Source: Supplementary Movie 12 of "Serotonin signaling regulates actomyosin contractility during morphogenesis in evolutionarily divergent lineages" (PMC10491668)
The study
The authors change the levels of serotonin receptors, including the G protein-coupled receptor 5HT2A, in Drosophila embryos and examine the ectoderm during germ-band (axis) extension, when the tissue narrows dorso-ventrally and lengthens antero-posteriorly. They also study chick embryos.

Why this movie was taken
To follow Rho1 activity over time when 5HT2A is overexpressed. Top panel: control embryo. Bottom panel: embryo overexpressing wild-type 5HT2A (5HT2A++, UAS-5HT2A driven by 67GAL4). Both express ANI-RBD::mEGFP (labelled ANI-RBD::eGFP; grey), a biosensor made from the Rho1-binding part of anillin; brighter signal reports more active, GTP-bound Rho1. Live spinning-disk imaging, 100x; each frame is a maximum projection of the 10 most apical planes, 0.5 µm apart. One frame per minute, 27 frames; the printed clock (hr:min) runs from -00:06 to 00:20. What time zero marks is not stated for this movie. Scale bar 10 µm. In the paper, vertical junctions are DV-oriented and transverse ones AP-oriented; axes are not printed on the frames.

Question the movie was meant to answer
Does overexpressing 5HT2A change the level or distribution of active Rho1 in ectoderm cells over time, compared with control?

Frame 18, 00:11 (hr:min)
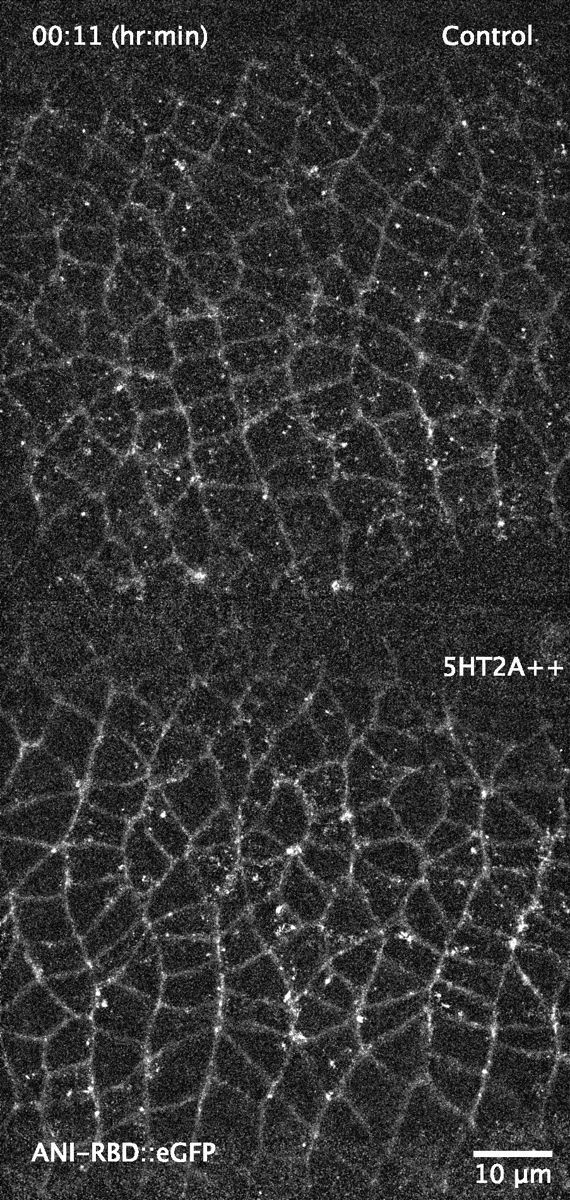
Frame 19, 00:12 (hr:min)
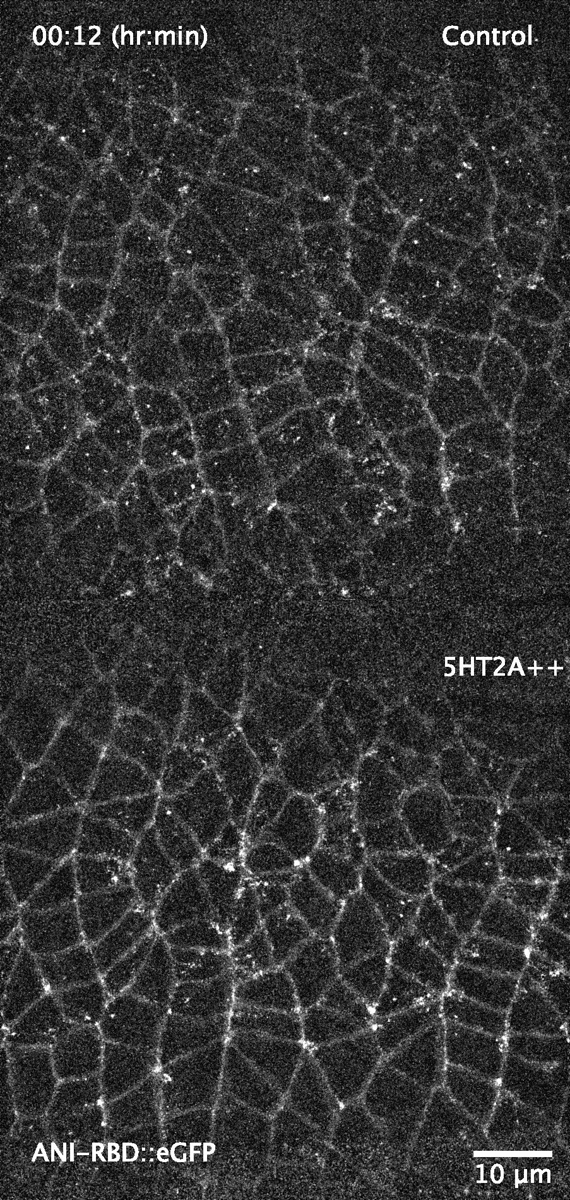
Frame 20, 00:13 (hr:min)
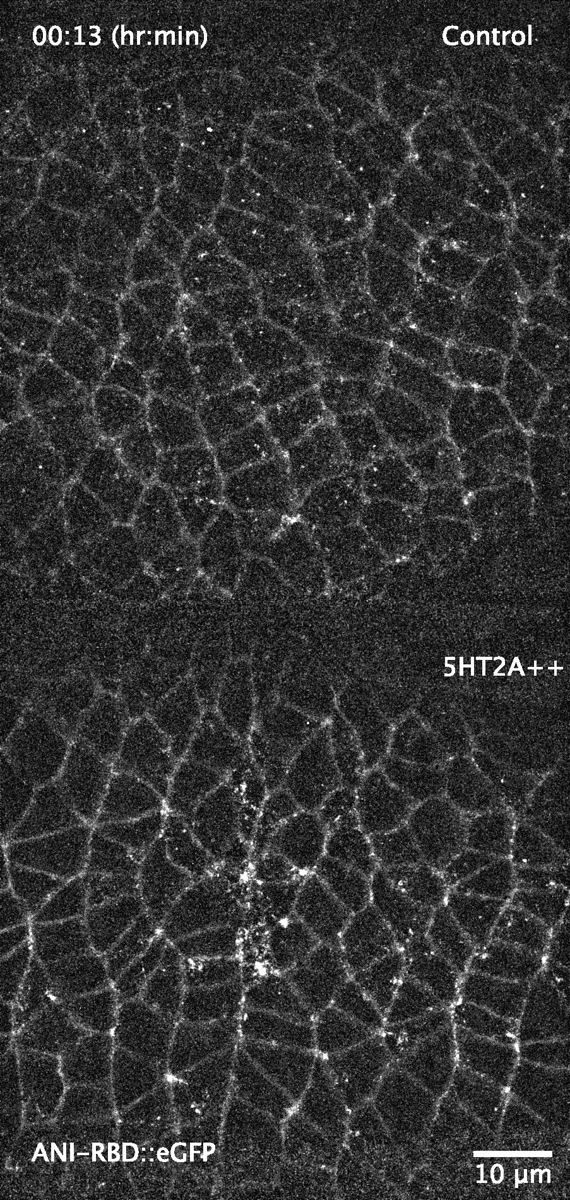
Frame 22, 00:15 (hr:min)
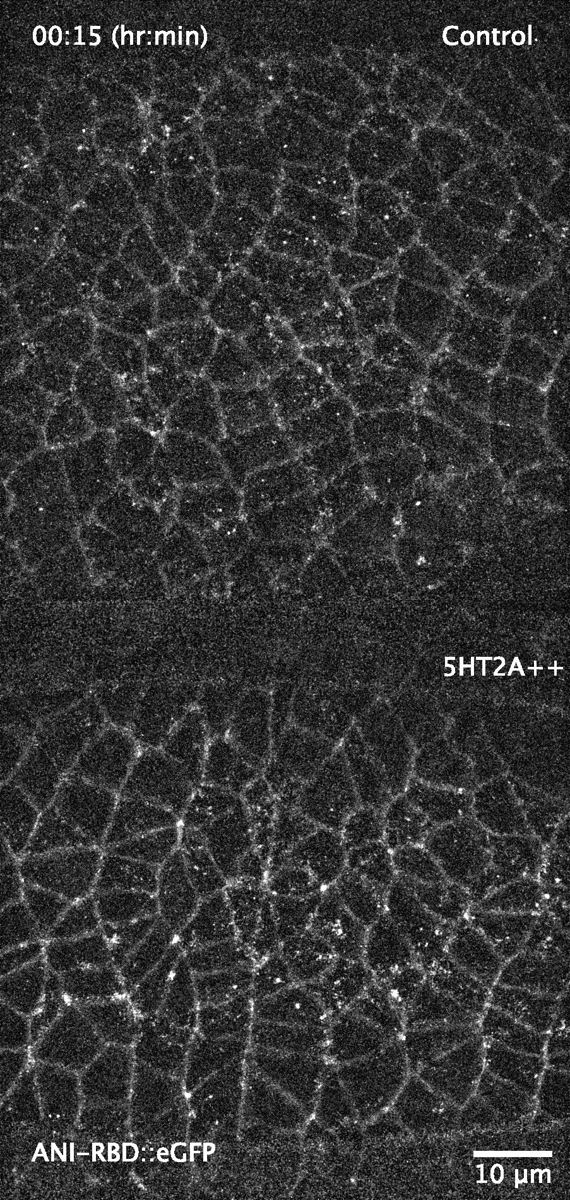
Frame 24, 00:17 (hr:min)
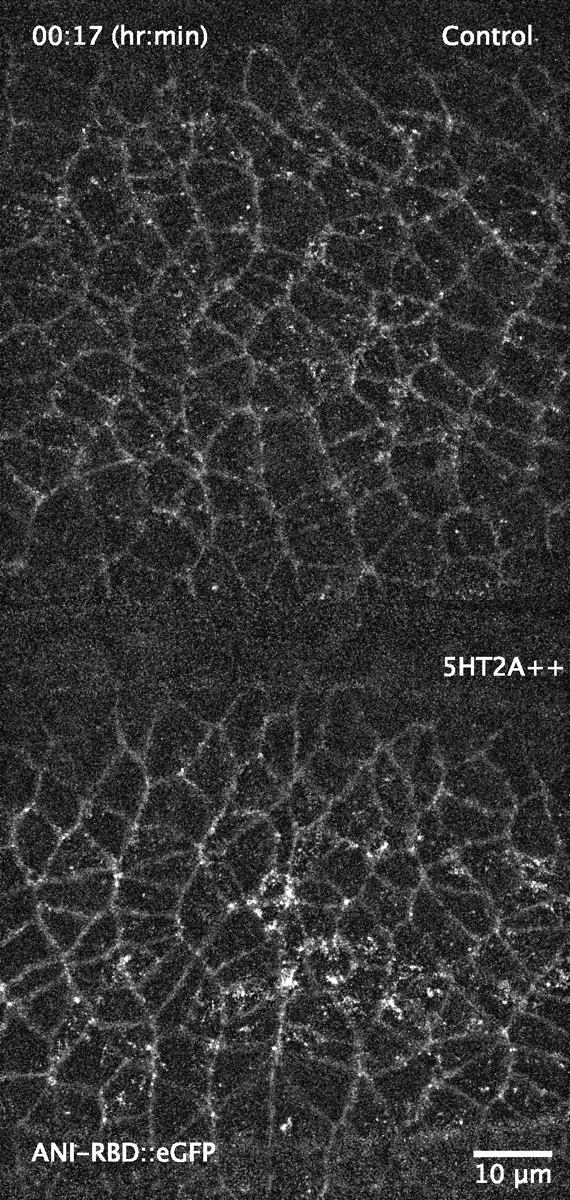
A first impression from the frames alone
Stacked cells flare active Rho1 together along one cable, and the same group fires again about four minutes later. At 00:12-00:13 dense sensor foci load several stacked cells along roughly 25 µm of one cable. They decay by 00:15, and the cable reloads at 00:16-00:17. In the frames this is larger than a single-cell pulse, while cells a column or two away stay dark and sharply outlined at 00:13. Medial Rho1 pulses in this tissue are usually described as cell-by-cell. Inference: extra receptor may bring a patch close to an excitable threshold so that tension along the cable, or shared ligand, synchronises neighbours. Chance overlap in one embryo remains possible, and one-minute sampling allows no real period to be claimed.

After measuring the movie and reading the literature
Rho1 flare along a cable; synchrony unproven
In one fly embryo with extra serotonin receptor, spots of active Rho1 gather along one line of cells, fade and partly return in a wider set of cells, but stacked neighbours were not found to pulse together more than chance, so ordinary pulses that happen to coincide remain the best explanation.

What is missing comes first. Rho1 in 5HT2A++ is shown in only one embryo, once a minute and without a membrane marker, so the test that would decide synchrony cannot be run. The double-rise score was not applied to controls.

During germ-band extension, ectoderm cells pulse Rho1 and myosin apically, and overexpressed 5HT2A lines up vertical junctions into long cables. The first reader saw stacked cells along one cable flare together and fire again about four minutes later, and proposed an excitable patch.

The flare is seen: one event pair, one cable, one embryo. In a box tracked with the cable, the area in bright foci rises from 2.4% at frame 18 to 5.7% at frame 20, falls to 3.0% at frame 22 and returns to 4.8% at frame 24. Columns 8-15 um away hold 1.4-2.7% at the first peak. The field as a whole changes little, so drift, bleaching or global focus do not explain it; a local focus change is not excluded. The signal is a broken run of clumps, mostly on the cable. The second rise is weaker and broader and includes the next column, so 'the same group' is not shown.

The pattern is uncommon. Among same-sized boxes, 13 of 113 score as high, but most are near this cable; away from it, 3 of 77 do. A site chosen by eye can still arise by chance. Multi-cell patches are visible in two controls, unscored.

If receptor synchronised stacked cells, they should co-vary. In 5HT2A++ Rho1 tiles, adjacent DV correlation is -0.007 and 0.045 (p 0.41, 0.075), with weak positives at longer DV distance (p 0.06, 0.095). One control reaches 0.105 and the other does not. In two other 5HT2A++ embryos, medial myosin in stacked cells lies between -0.034 and 0.010, and 0 of 4 windows exceed distant pairs, although 3 of 4 lie above noisy paired controls. Myosin is an indirect readout and that test had no planted control. Myosin pulses lose memory by 30 s; if Rho1 is similar, a four-minute interval means little (inference).

The paper plots junctional means for 8 control and 11 overexpressing embryos; the passages read do not mention coordinated flares. The nearest opened paper finds neighbour-biased pulses in the ventral furrow; what is left here is one unreplicated event.

My reading, about 75%, is that ordinary pulses coincided along one cable. Receptor-driven synchrony is about 7%, untested as a cause.

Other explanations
Shares of the remainder.
1. Local focus or apical folding brings clumps into the projection: about 10%. For: single channel, maximum projection, no membrane marker. Against: field-wide foci steady, junctions nearby stay in focus.
2. Receptor brings a patch near an excitable threshold and neighbours synchronise: about 7%. For: first flare lines up on one cable, the pattern is uncommon elsewhere (3 of 77), weak late DV correlations. Against: no significant stacked-neighbour excess, patches in controls, second flare includes other cells.
3. Other, including a receptor-specific regional zone tied to long cables or rosettes without pulse synchrony: about 8%. For: lateral spread at frames 23-26; the paper reports longer cables and earlier rosettes in 5HT2A++. Against: does not explain the dip at frame 22; rosettes were not scored at this site.

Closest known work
Nearest opened: PMC4445457 (Xie and Martin 2015, passages): ratcheted pulses in the ventral furrow have neighbouring contractions more often than randomised pulses. Same idea of neighbour coordination; different tissue, MyoII and cell area rather than Rho1, no receptor overexpression. Left as new: only one unreplicated flare beside a cable in 5HT2A++, with synchrony unshown.
PMC10491668 (source, opened): same movie; longer cables and earlier rosettes; no neighbour timing in the passages read.
PMC4775222 (opened, passages): germband cell areas oscillate with a 130 s period, and new edges elongate with contraction of surrounding cells. Same tissue; no cable-wide flare reported in the passages read.
PMC7043108 (review, opened, passages): medial actomyosin pulses flow toward vertical junctions in the germband, which could load a cable from adjoining cells.
PMC7710677 (abstract only): strength of Rho positive feedback tunes pulse oscillation in single cells.

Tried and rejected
The novelty label refers to the coordinated repeat; the first flare itself is real. Failed scripts: a check (missing module), a check (panel crops of different width), a check (tracked no cells; not counted as a negative). A check replaced them with seeded watershed, 40-83 tracked cells per panel and window; median tracks 15-21 of 30 frames in five of eight panels, and 8-11 stacked pairs in three.
Positive values that run against my reading or come from many tests: Movie 3 5HT2A++ frames 40-70, row neighbours 0.061 (p 0.032) and oblique 0.051 (p 0.049), not repeated in frames 70-100 (-0.028 and 0.024). Movie 6 control stacked 0.051 (p 0.078). Movie 11 mutant late tiles DV1 0.059 (p 0.028) and AP2 0.062 (p 0.032); early AP2 0.09 (p 0.02). Movie 11 control early DV1 0.048 (p 0.03). Adjacent tiles share junctions and even cells, so small positive values are expected, and the control's 0.105 may be inflated in this way. The Movie 12 control gave DV1 -0.001 (16 pairs) and 0.021 (60 pairs), not significant, so only one of two Rho1 controls exceeds 5HT2A++ clearly. Early control (Movie 12) and mutant tile sets had only 24 and 20 tiles because of drift. I withdrew my earlier statement that the pattern is common at 11.5%, since most of those boxes lie near the cable.

